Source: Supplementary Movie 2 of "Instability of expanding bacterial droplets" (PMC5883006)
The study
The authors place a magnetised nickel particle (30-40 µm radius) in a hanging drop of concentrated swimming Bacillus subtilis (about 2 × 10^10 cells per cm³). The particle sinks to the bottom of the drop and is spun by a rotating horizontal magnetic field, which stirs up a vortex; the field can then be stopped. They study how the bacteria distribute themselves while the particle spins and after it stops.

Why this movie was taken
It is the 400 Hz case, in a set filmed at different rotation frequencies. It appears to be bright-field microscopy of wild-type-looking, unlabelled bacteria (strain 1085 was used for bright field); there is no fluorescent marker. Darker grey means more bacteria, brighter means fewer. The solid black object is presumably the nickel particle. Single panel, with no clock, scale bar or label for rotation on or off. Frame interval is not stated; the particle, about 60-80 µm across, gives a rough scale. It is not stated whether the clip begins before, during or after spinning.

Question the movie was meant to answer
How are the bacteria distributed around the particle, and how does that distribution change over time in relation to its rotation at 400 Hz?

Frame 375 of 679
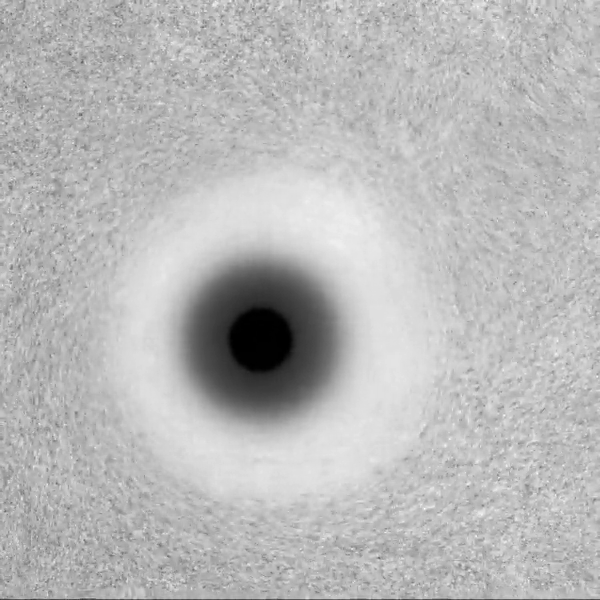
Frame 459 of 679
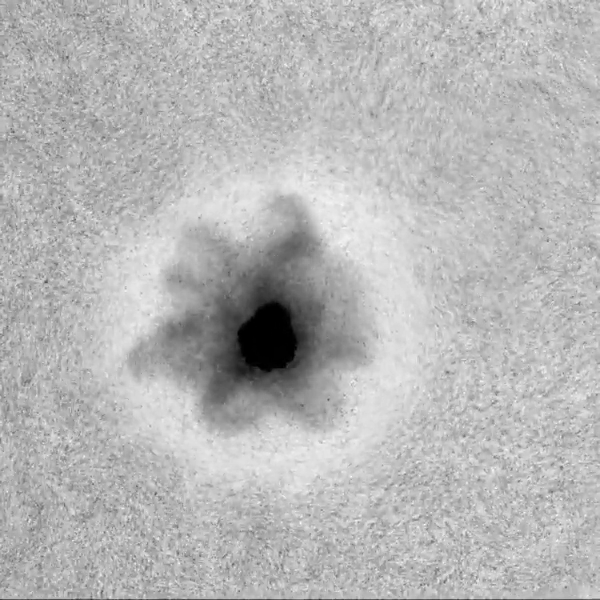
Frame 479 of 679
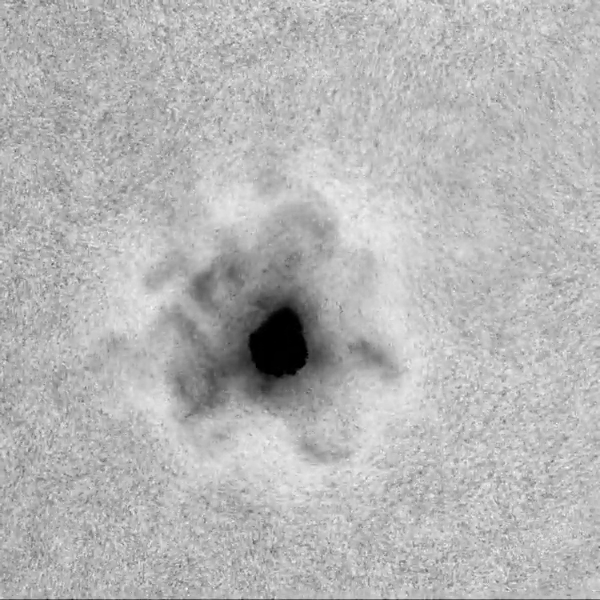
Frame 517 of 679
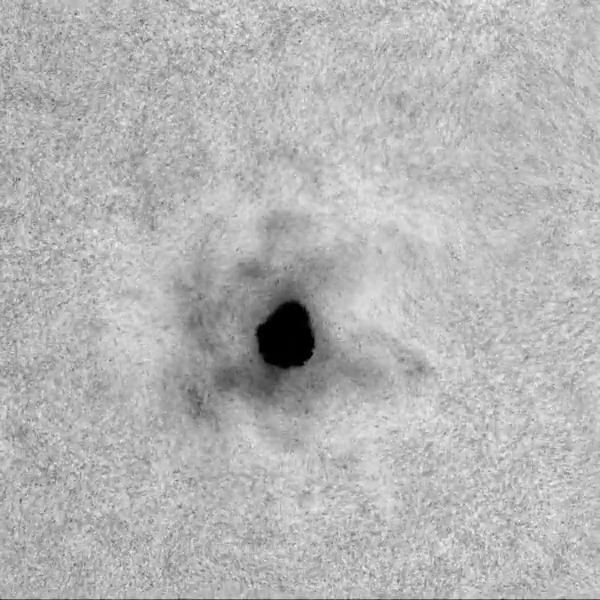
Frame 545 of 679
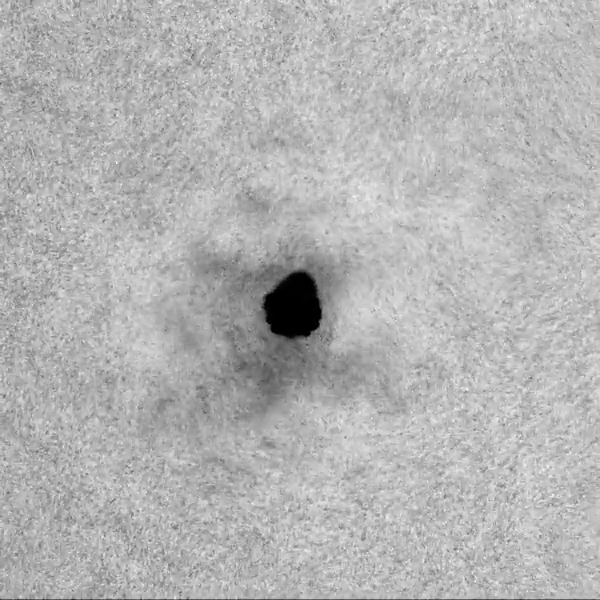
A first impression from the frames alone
The released crowd spreads smoothly at first, then its edge breaks into six or seven outward lobes. Seen: the irregular particle outline returns by frame 437. The round disc first enlarges and mottles, is scalloped by about frame 445, and has six or seven uneven lobes by 459, with cell-poor fluid entering between them. The lobes turn together very little. Six or seven lobes on an edge about 2.8 particle radii out implies a spacing of roughly 2.7 radii (about 80-110 µm for a 30-40 µm radius). Established: dense pusher suspensions generate collective flows. Inference: the cells align radially as they leave and their combined pushing amplifies bends in the front, an active instability of an expanding bacterial droplet. Leftover vortex flow and gravity-driven fingering are weaker alternatives.

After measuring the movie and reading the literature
Released bacterial crowd bursts into uneven lobes
When the spinning particle stops, the packed disc of swimming bacteria under it widens and its rim breaks into about six or seven outward lobes, which is the main result already reported in the paper the movie comes from.

The observation is real, and it is the headline result of the source paper, so its novelty is low. The mechanism cannot be tested in these movies: none shows cell orientation, measured flow, or a dead-cell droplet of equal density.

While the nickel particle spins, a dense disc of Bacillus subtilis sits under it with a nearly circular rim. The irregular particle outline returns at frame 437. The rim then grows from 83.7 px to 95.2 px by frame 455, while its scatter rises from about 2 px to 11.5 px at 459 and 14.4 px at 465. Five grey levels each give six or seven lobes at 459, and a threshold-free ring measure also rises steeply. The smooth phase is shorter than described: roughening starts with the expansion, and two- and three-fold bulges lead until about 449. The lobes turn about 9 degrees over 20 frames.

Lobes appear in 2 of 2 high-frequency events, one at 400 Hz and one at 160 Hz, the latter with only three to six. None is visible in the single 40 Hz movie, but my measurements there are inconclusive because the particle drifts into the measured zone.

In Movie 2, bulging rim parts advance faster, as the paper reports. In Movie 1 the same test was mostly not significant: 4 of 12 settings, and 2 of 12 with independent frames. My evidence for this feedback is therefore one event.

The paper reports the explosive instability, the early expansion, a length of 50-100 microns and stability below 100 Hz. Fig. 1c looks like this movie near frame 470; Fig. 3 traces the rim.

The interpretation is half right. An active instability is what the authors argue, but they start the cells along the rim and let bends produce outward streaming. Alignment along streamlines was seen in their earlier dilute work. The first reader's radial alignment is not shown.

Other causes are less likely but not all excluded. Gravity-driven fingering has no direct test. Particle shape matches early bulges in Movie 2 (r 0.51-0.66), weakens, and partly returns at 461-465 (0.30-0.41). It is weak in Movie 1, and spinning frames score similarly, so that test decides little.

The nearest paper is the source itself. Trapped swimmers that 'explode' on release are a relative, with no lobes in the passages read. Nothing in the finding remains new.

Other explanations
1. Particle shape or motion sets the lobes (about 10% as cause). Seen for: Movie 2 rim matches the particle outline early (r 0.51-0.66 at 437-449) and partly again late (0.30-0.41 at 461-465, 93-98th rotation percentile). Seen against: 0.17-0.30 at 453-459; in Movie 1 0.22-0.41 at 457-463, then about zero (-0.21 to 0.22) while lobes grow. The test has a poor null: spinning, motion-blurred frames already score 0.12-0.37 (Movie 2) and up to 0.78 (Movie 1), at similar percentiles. The particle also drifts after the stop (centroid about 23 px from 437 to 471). So bias is not excluded. 
2. Leftover vortex (about 3%). Against: about 9 degrees of turning over 20 frames; viscous decay at 30-200 µm takes about 1-40 ms (inference). 
3. Gravity-driven fingering (about 7%). Against: lobes on all sides, which does not by itself exclude it; low-frequency discs do not lobe, but they are also smaller and less dense. No test possible here. 
4. Threshold, drift, focus or display artefact (about 1%). Against: five grey levels plus a threshold-free ring measure agree in Movie 2. Spin blur can hide fine structure before the stop but not create later growth.

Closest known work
PMC5883006 (source; opened): same event, lobes and spacing range; differs from the first reader only in the assumed alignment (along the rim, not radial). 
PMC4814579 (opened in passages): same group, 2-40 Hz; vortex aligns cells along streamlines, traps some, which swim away after the stop; no lobes in the passages read, and the source says no instability was seen there. 
PMC4792924 (opened in passages): acoustically trapped Janus swimmers 'explode' on release; ballistic then diffusive spreading, no lobes in the passages read. 
PMC6299137 (opened in passages): swarm eroding passive cells; cites the source's 'violent instability when released'. 
PMC13490374 (not opened; abstract only): bacterial turbulence deforming phase-separated droplets. 
Left as new: nothing in the finding itself; only the lobe count and mode growth measured here.

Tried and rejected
Threshold artefact: rejected at five grey levels and by ring brightness. 
Residual rotation: rejected, about 9 degrees. 
Particle-outline template: not a full explanation, but not excluded as a bias; the null is poor. 
Movie 3 as a measured negative: inconclusive. Contour modes 4-12 step up at the stop and then show little growth (1.46 at 122, 1.54 at 134 at level 150; 1.81 to 2.19 at level 175, with 2-4 small peaks), while SD rises to about 5 px as the particle drifts. Ring brightness rises from 1.2 to 3.7-4.5 at +3 to +11 frames, then to 18.9, which I attribute to the drifting particle entering the ring (drift tracked). So absence at 40 Hz rests mainly on the eye and the paper. 
Velocity-curvature feedback in Movie 1: mostly not significant. 
Absolute speeds: not computed; frame interval not stated.

